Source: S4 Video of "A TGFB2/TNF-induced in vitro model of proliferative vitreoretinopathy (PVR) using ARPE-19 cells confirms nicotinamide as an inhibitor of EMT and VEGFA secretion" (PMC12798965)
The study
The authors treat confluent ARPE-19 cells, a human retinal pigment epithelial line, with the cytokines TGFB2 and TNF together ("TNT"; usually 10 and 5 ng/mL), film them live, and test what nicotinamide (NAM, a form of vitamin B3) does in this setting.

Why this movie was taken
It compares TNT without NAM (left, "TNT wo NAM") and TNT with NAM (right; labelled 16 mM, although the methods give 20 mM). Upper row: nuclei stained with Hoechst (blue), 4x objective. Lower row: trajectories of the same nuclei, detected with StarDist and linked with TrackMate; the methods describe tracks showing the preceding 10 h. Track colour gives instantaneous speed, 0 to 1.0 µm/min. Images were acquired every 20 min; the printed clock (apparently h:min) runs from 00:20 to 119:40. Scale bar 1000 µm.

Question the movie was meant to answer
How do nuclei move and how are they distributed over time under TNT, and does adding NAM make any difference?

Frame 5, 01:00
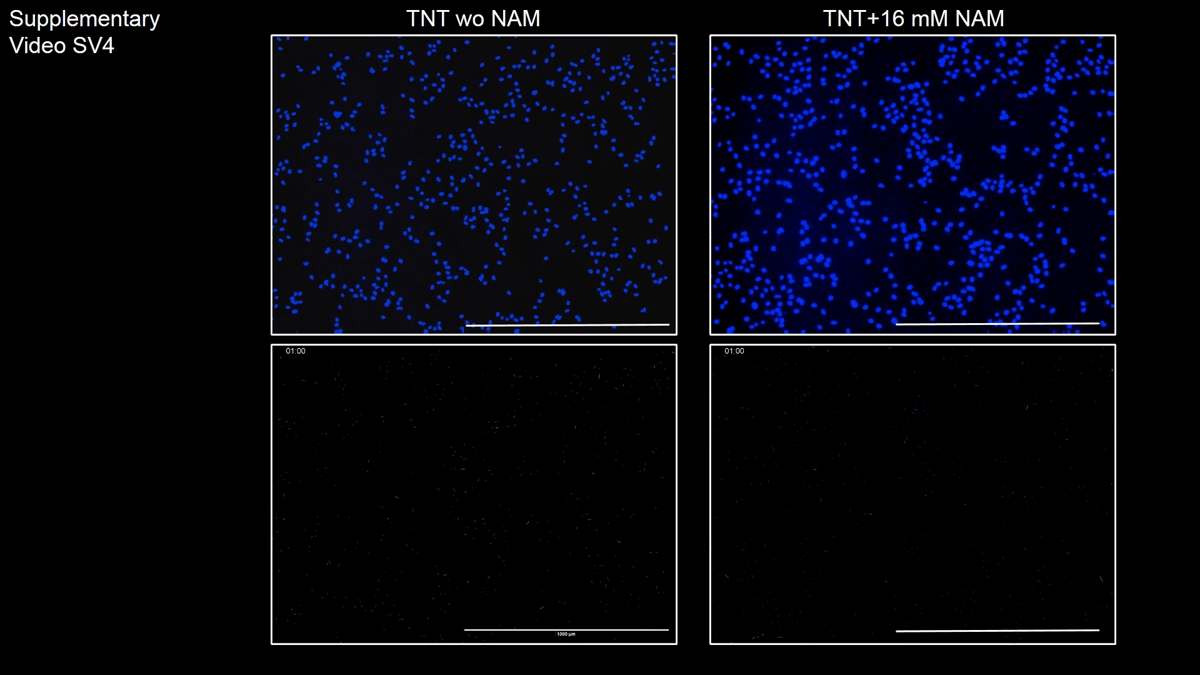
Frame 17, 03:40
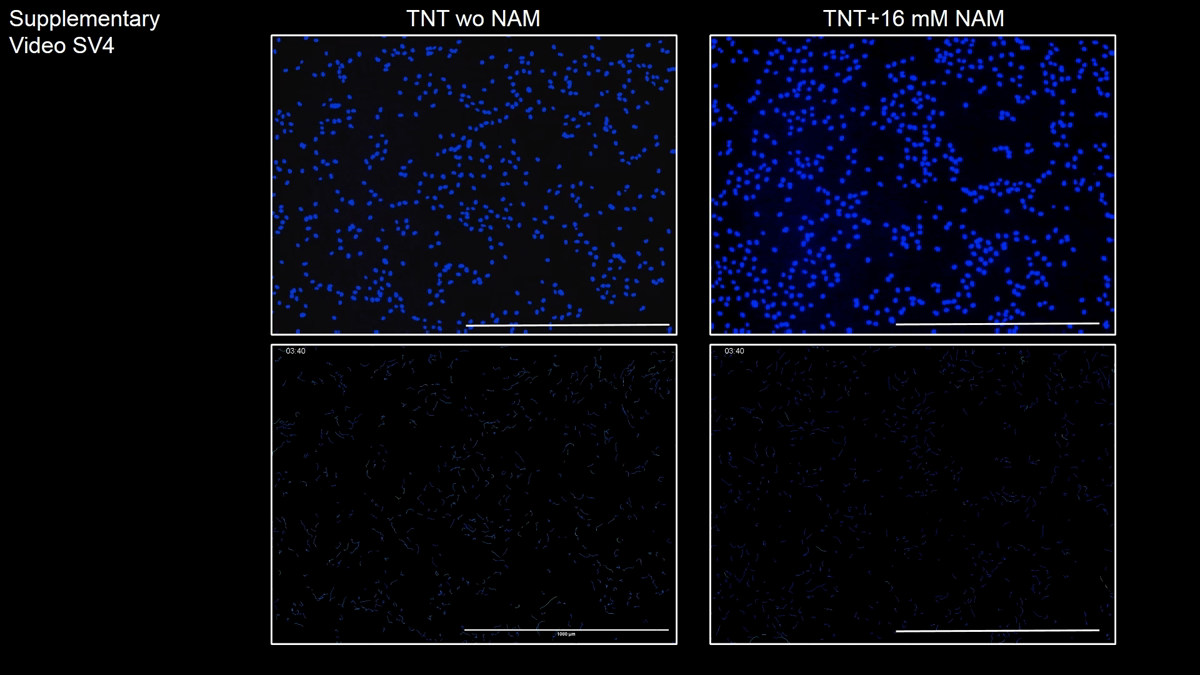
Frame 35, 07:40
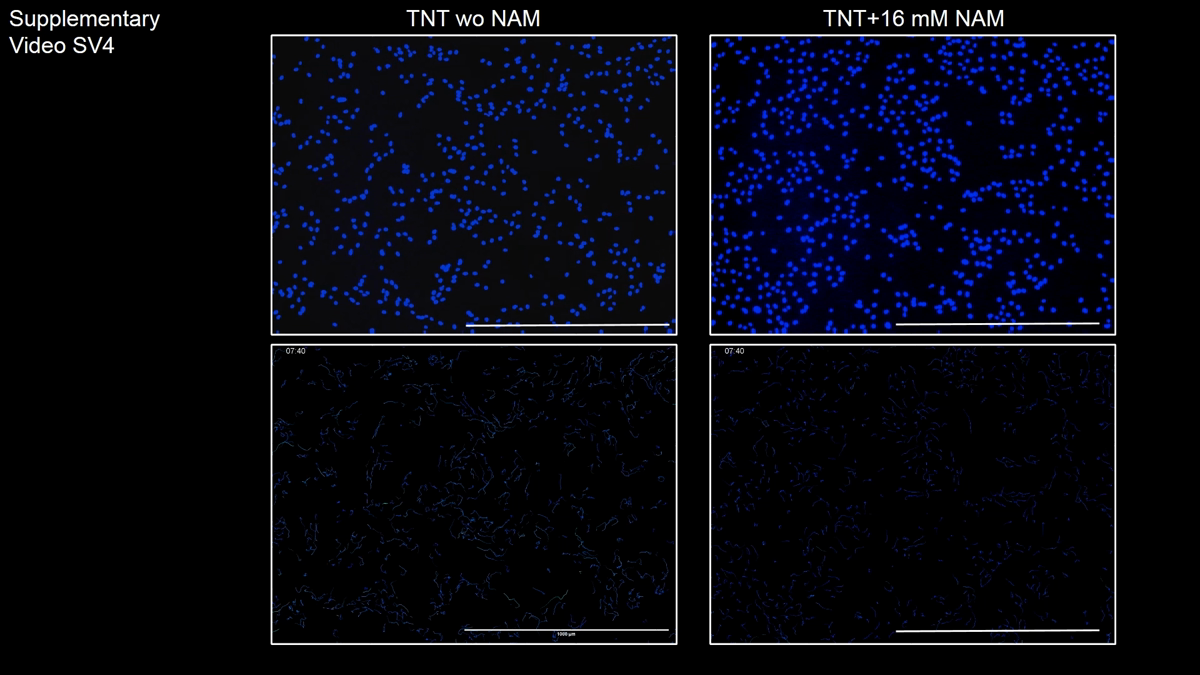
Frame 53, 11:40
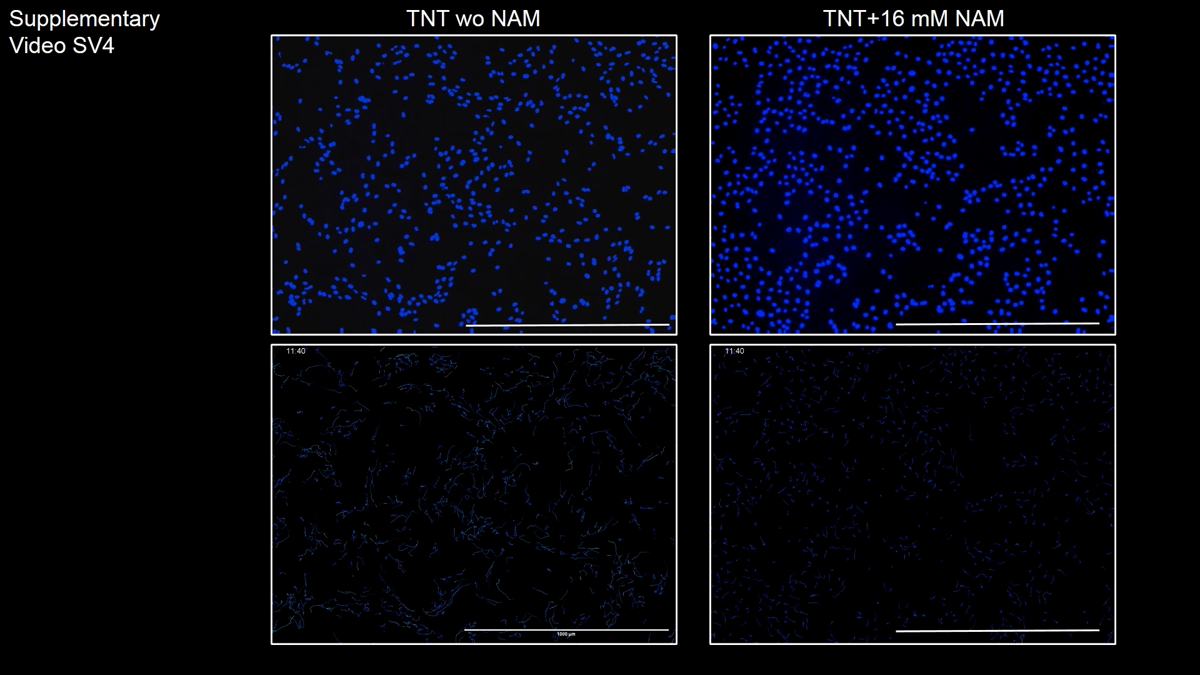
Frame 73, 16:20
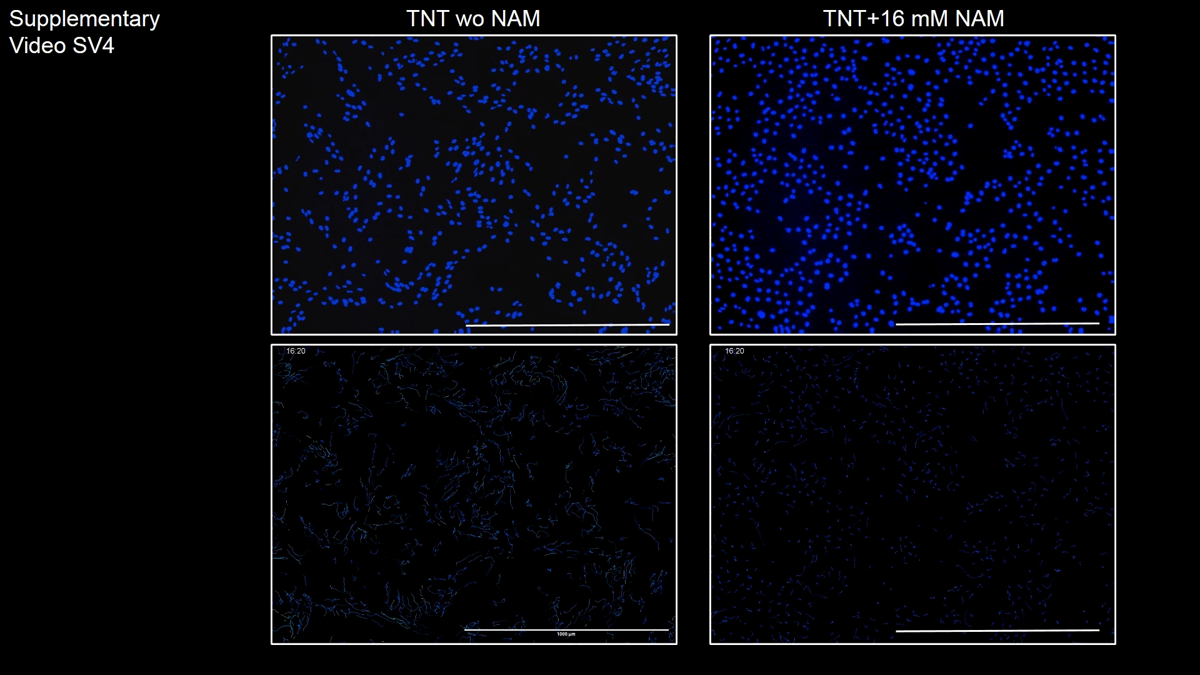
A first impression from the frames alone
NAM slows cells only after several hours, later than direct kinase inhibition would predict. Both cultures start with the same movement (about 6.5 µm median shift at 01:00) and are close at 03:40 (17 against 19 µm). They separate clearly by 07:40, and NAM cells reach their low speed only by about 12 to 18 h. Acute ROCK inhibition usually changes adherent cells within minutes to an hour. If NAM was present from the start, this delay favours a slower route: NAD+ or sirtuin/PARP-dependent change, altered gene expression, or failure to develop a cytokine-induced programme. The notes list several routes but do not use the timing to rank them.

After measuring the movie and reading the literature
Nicotinamide-treated cells slow from the first hours
In one filmed well, cells given scarring cytokines plus nicotinamide start about as fast as cells given the cytokines alone but slow from the first or second hour and reach half speed in about six to seven hours, not after the long delay first reported.

What cannot be tested comes first: one well per condition, no other movie with nicotinamide (NAM), an unstated interval between adding NAM and filming, and no inhibitor data. The timing below is seen; its cause is inferred and its mechanism untested.

In this well NAM-treated cells slow, but not after the long delay the first reader saw. I linked individual nuclei through the Hoechst panels. Both wells start nearly alike: 3.23 and 3.31 µm in the first 20 minutes, 0.203 and 0.198 µm/min in the first hour. The NAM well then falls: hourly displacement 9.5, 8.3, 7.1, 6.1, 5.5, 5.1, 4.8 and 4.5 µm in hours 0 to 7, against 10.3, 10.4, 9.4, 9.4, 8.7, 9.5, 9.5 and 10.0 without NAM. The intervals separate from the second hour. Half speed is reached at 6-7 h; the fit gives a time constant of about 3 h with a lag of at most 0.6-0.9 h. A shallow minimum does fall at 12-15 h. Unlinked nearest-neighbour distances reproduce the reader's closeness at 03:40 (20.1 against 18.9 µm) because they saturate.

Of 445 NAM nuclei followed for 8 h, 347 slowed and 98 did not; in the other well 165 of 320 slowed. All six sub-regions fell, synthetic shifts are recovered within about 5%, and position noise is 0.1-0.2 µm. Density does not predict speed. The NAM well is denser and hazier at the start, so a chance difference between wells stays open.

The early gap is mostly lost speed in the NAM well: cytokine-only cells in this movie dip about 15% by hour 4 and exceed their start, with separated intervals, only by about 17 h. This weighs against failure to develop a cytokine programme as the main early cause. One measurement goes the other way: in S2, cytokine-treated cells speed up within 3-6 h. The S2 untreated control keeps its speed for 8-10 h, which argues against settling. The paper says NAM also slows control cells. The best reading is a progressive brake on existing motility (about 65%).

The timing does not rank mechanisms. A 3-h fall is slower than an immediate, complete ROCK block would suggest, but partial inhibition with slow remodelling also fits; NAM acts through CK1/ROCK in stem cells. NAD+ and transcription routes fit too.

The source paper, the nearest known work, reports the slowing and a 10-h readout but maps only 24, 48 and 72 h. The hourly curve is what is new, a small addition. A decisive test: add NAM, Y-27632 or a CK1 inhibitor to control cells already being filmed.

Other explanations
Routes (these overlap with the best explanation; none tested):
1) Slow route (NAD+/sirtuin/PARP/transcription), first reader: about 35% as dominant route. For: e-fold of 3 h is slower than minutes. Against: no multi-hour lag; fitted lag at most 0.6-0.9 h.
2) ROCK/CK1 inhibition with slow downstream remodelling: about 35%. For: NAM lowers phospho-MLC2 and acts by CK1/ROCK rather than PARP/SIRT in stem cells. Against: no test in these cells; an immediate complete block would look faster; the ROCK paper passages I read give 24-h averages, not onset times.
Alternatives:
3) Failure to develop a TNT programme as main cause of the EARLY split: about 15%. Against: S4 TNT has not accelerated when NAM cells are near half speed. For: S2 TNT does speed up within 3-6 h, and TNT could be sustaining speed that would otherwise fall. It probably widens the later gap (14.1 vs 4.8 µm at 24 h).
4) Settling after medium change or transfer: about 10%. TNT dips only 15%; S2 control does not dip.
5) Chance difference between wells: about 15%. The NAM well is denser and hazier (blue background 42 falling to 22 by about 4 h and 18 by about 7 h). Imaging artefact is unlikely; a biological well difference cannot be excluded.
6) Osmotic or toxic load of millimolar NAM: not excluded; no systematic viability assay. Against overt toxicity: detected nuclei rise from 527 to about 690.

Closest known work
Nearest, opened: PMC12798965 (source). Same: NAM slows control and TNT cells, early readout within 10 h. New here: the hourly curve, near-equal start, tau about 3 h, and that the early gap is loss of speed in the NAM well. PMC8235863 (opened at passages): NAM acts via CK1 and ROCK, lowers phospho-MLC2, not via PARP/SIRT, in human stem cells; no motility, read over days. PMC6934852 (opened at passages): ROCK inhibition lowers keratinocyte and A-431 velocity over 24 h; no NAM. PMC10136838 (opened at passages): IKK-beta inhibition blocks RPE EMT; cites Boles et al. 2020 (NAM prevents human RPE EMT), which the search did not return and I did not read. PMC8630224 (abstract only): NAM as kinase inhibitor in cardiac differentiation. No search result gave slowing kinetics for NAM.

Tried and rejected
Nearest-neighbour displacement from image 1: reproduces the apparent lag but saturates. Two detection scripts failed and were replaced. Drift, localisation noise, density and a single slow sub-region do not explain the decline. Settling: absent in S2 control over 8 h. Medium replenishment near 72 h: no abrupt speed step in the NAM well (4.5-5.1 µm). S2 scale assumes an equal field width, so its absolute speeds are approximate; its trend is not affected. Tracking stopped at image 307 (about 102 h). Corrected on re-check: half speed is at 6-7 h, not 5; haze takes about 7 h to fall to 18; S2 TNT accelerates early.

